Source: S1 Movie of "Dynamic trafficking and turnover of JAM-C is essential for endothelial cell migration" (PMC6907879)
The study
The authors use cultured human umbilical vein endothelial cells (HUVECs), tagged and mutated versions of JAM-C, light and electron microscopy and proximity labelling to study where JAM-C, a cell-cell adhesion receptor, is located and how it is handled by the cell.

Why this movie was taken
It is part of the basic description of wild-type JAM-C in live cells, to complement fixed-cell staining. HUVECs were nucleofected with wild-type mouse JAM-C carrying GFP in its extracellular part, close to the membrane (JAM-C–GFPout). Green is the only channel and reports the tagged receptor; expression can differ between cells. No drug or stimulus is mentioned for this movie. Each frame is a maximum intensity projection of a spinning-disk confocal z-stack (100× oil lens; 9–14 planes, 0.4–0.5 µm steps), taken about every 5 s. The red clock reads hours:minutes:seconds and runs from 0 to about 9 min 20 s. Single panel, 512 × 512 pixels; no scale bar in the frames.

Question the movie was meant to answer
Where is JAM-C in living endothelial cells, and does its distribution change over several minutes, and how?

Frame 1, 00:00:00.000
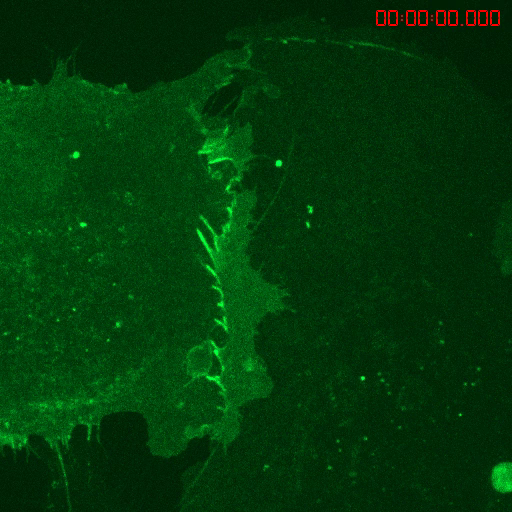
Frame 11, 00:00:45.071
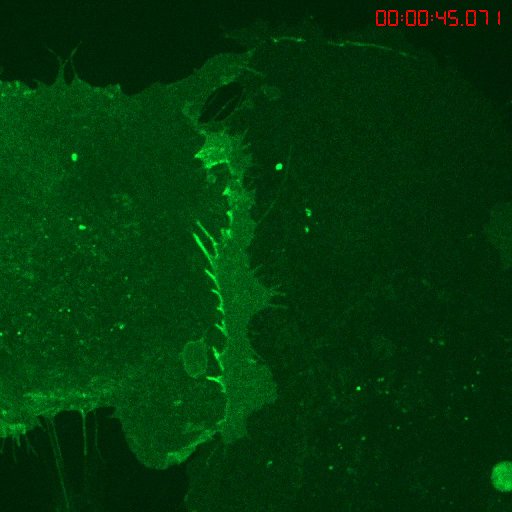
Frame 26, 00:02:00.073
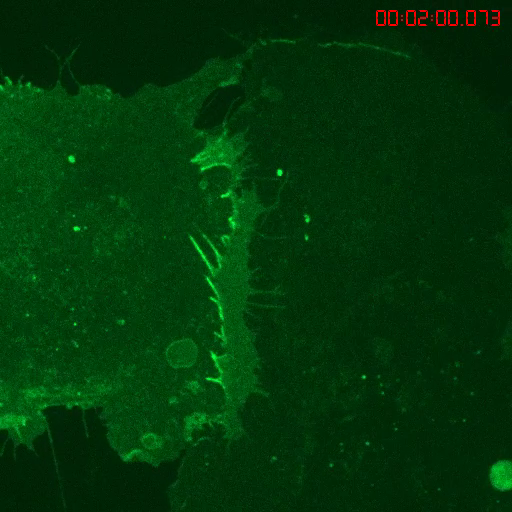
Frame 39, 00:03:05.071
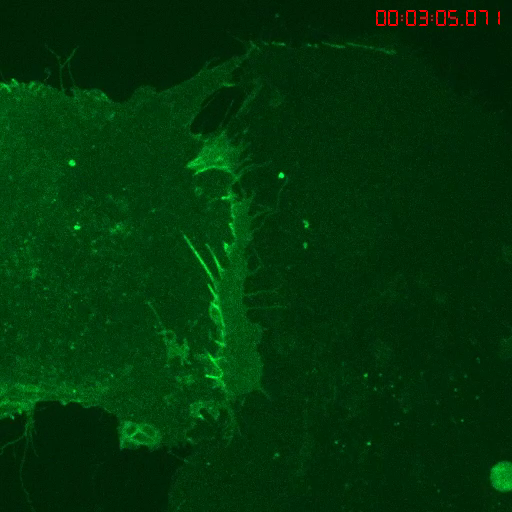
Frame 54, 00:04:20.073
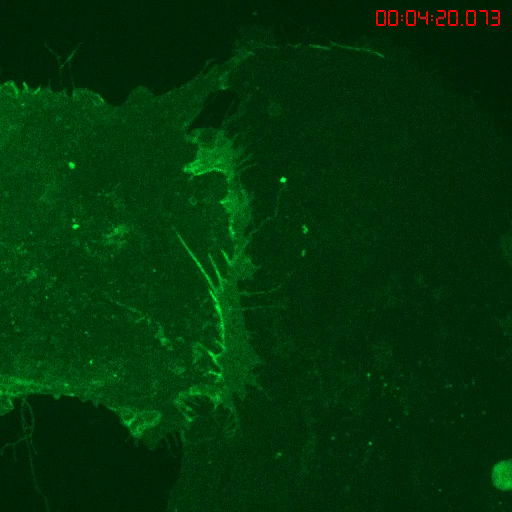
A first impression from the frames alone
A JAM-C-lined vacuole leaves the junction, rounds, turns angular and resolves into tubules and fragments. Frames: the ring touches the lower spikes at frame 1, and at about frame 4 a thin JAM-C line runs from it toward the lower margin. It separates, is smooth and round by frame 26, squared with corner projections by frame 30, star-shaped by frame 33, and a long thin tubule plus fragments by frames 42-55. Established: shrinking macropinosomes lose fluid and are tubulated by sorting nexins and motors. Inference: the angular stage suggests several points pulled outward as volume falls, so one compartment could sort JAM-C into many carriers. Its start at the contact makes it a candidate bulk route for junction-adjacent receptor, one that need not deplete the spikes. Release from the junction was not seen from its beginning, so the origin is uncertain.

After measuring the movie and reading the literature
Large JAM-C vacuole near a junction breaks into tubules
In one living blood-vessel lining cell, one large compartment coated with the adhesion protein JAM-C moves away from a cell-cell contact, collapses from a smooth disc into a star and breaks into thin tubes and fragments; the source paper already shows and describes this same compartment.

The tests that would prove the mechanism (fluid tracer, z-stacks, coat and cytoskeleton markers, inhibitors) cannot be run on this movie. What can be checked is the sequence, and for this one vacuole the first reader's description holds.

In the left cell a JAM-C-lined ring touches the lower junctional spikes from the first frame, with a thin line running from it at frames 3-4, and is free by about frame 13. It drifts from the junction and becomes a near-perfect disc, circularity 0.93 at frame 26. Within 35 seconds the compact core falls from 787 to 423 pixels while arms grow and the perimeter rises from 106 to 171. The core loss is 37-49% across two thresholds and three filter sizes; at a third, higher threshold the disc itself is lost, so nothing can be concluded there. Total outlined area barely changes, as core turns into arms. A branched tubule at frames 41-48 and fragments by 50-62 follow, although a second sheet crosses them at frames 40-45. Drift, bleaching and saturation do not explain the shape change.

The best reading is a macropinosome-like vacuole drawn out into tubules. A second ring at the same spikes has a visible start: a sheet appears at frame 39, curls and becomes a ring at 46-48. It then shrinks and breaks up, core 552 to 108 pixels by frame 57, but stays by the spikes and gives no long tubule. In S4 a junction-corner ruffle leaves a JAM-C patch, again without a resolved tubule. So the full tubulation is seen in 1 of 3 events, and a complete course from ruffle to tubule in 0 of 3. The bafilomycin movies gave no valid absence test. Closure from the medium is untested, so an open fold remains possible.

The wider claim, a bulk route for junction-adjacent receptor that spares the spikes, is not supported. The lower junction window lost signal (129.5 to 43.4) while the upper one kept most of it (129.1 to 113.1), but retraction of the edge confounds this.

The source paper already reports the finding. Fig 2G boxes this exact vacuole and shows it from 125 to 280 s; the text describes large membranous structures near junctions whose tubular extensions detach and move away, dissolving the original. Shrinkage with tubulation is known for macropinosomes elsewhere. What is left is modest: measurements on one vacuole and a second ring seen to fold from a sheet at the same site.

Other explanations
1. Dorsal or interdigitating fold still open to the medium (0.15 for the target, higher for the second ring, which stays against the spikes). For: projection only; first ring joined to spikes and line in frames 1-12; ruffles common. Against: free body with no visible connection at frames 21-27, several tubules, fragments moving off. 2. Trans-endocytosed neighbour membrane (0.05). For: origin at spikes, and VE-cadherin does it. Against: large smooth outline; one colour cannot assign the donor. 3. Pre-existing swollen endosome beside the junction (0.04). Against: touches the spikes at the start; a second ring forms there. 4. Imaging artefact (<0.01 for frames 13-39), by; overlap does affect frames 40-45.

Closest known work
Nearest: PMC6907879 (source; passages and Figs 1, 2, 9 opened): same vacuole, movie and description. Left as additional: shape measurements, the second ring's curling origin, and the macropinosome name. PMC8325962 (passages opened): macropinosomes in RPE-1 cells form retromer-, actin- and JIP4-positive recycling tubules; same kind of tubulation, no JAM-C. PMC9203271 (passages opened): macrophage macropinosomes shrink to about 20% of volume over 10 min by ion efflux, facilitating budding; slower, no junction. PMC8110786 (passages opened): tubular recycling compartment at asymmetric HUVEC junctions controls VE-cadherin; no collapsing vacuole in the passages read. PMC3946293 (passages opened): VE-cadherin trans-endocytosis, insensitive to macropinocytosis inhibitors; a rival. PMC9630563 (search abstract only): macropinosomes fragment into tubules and vesicles.

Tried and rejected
Ring detectors: first returned nothing; second ranked junctional loops above the known vacuole, which was not among its top main-movie hits, and stopped early in S2; neither was used. Segmentation before frame 13 and at frame 40 merges the ring with spikes or sheet; discarded. Spike depletion: brightest-pixel signal above background in a fixed window over the lower junction fell from 129.5 (frame 1) to 43.4 (frame 65), against 129.1 to 113.1 in the upper window. This goes against the reader's remark that the route need not deplete the spikes, but the window lies just below the ring site and the lower edge retracts through it, so it is inconclusive either way.

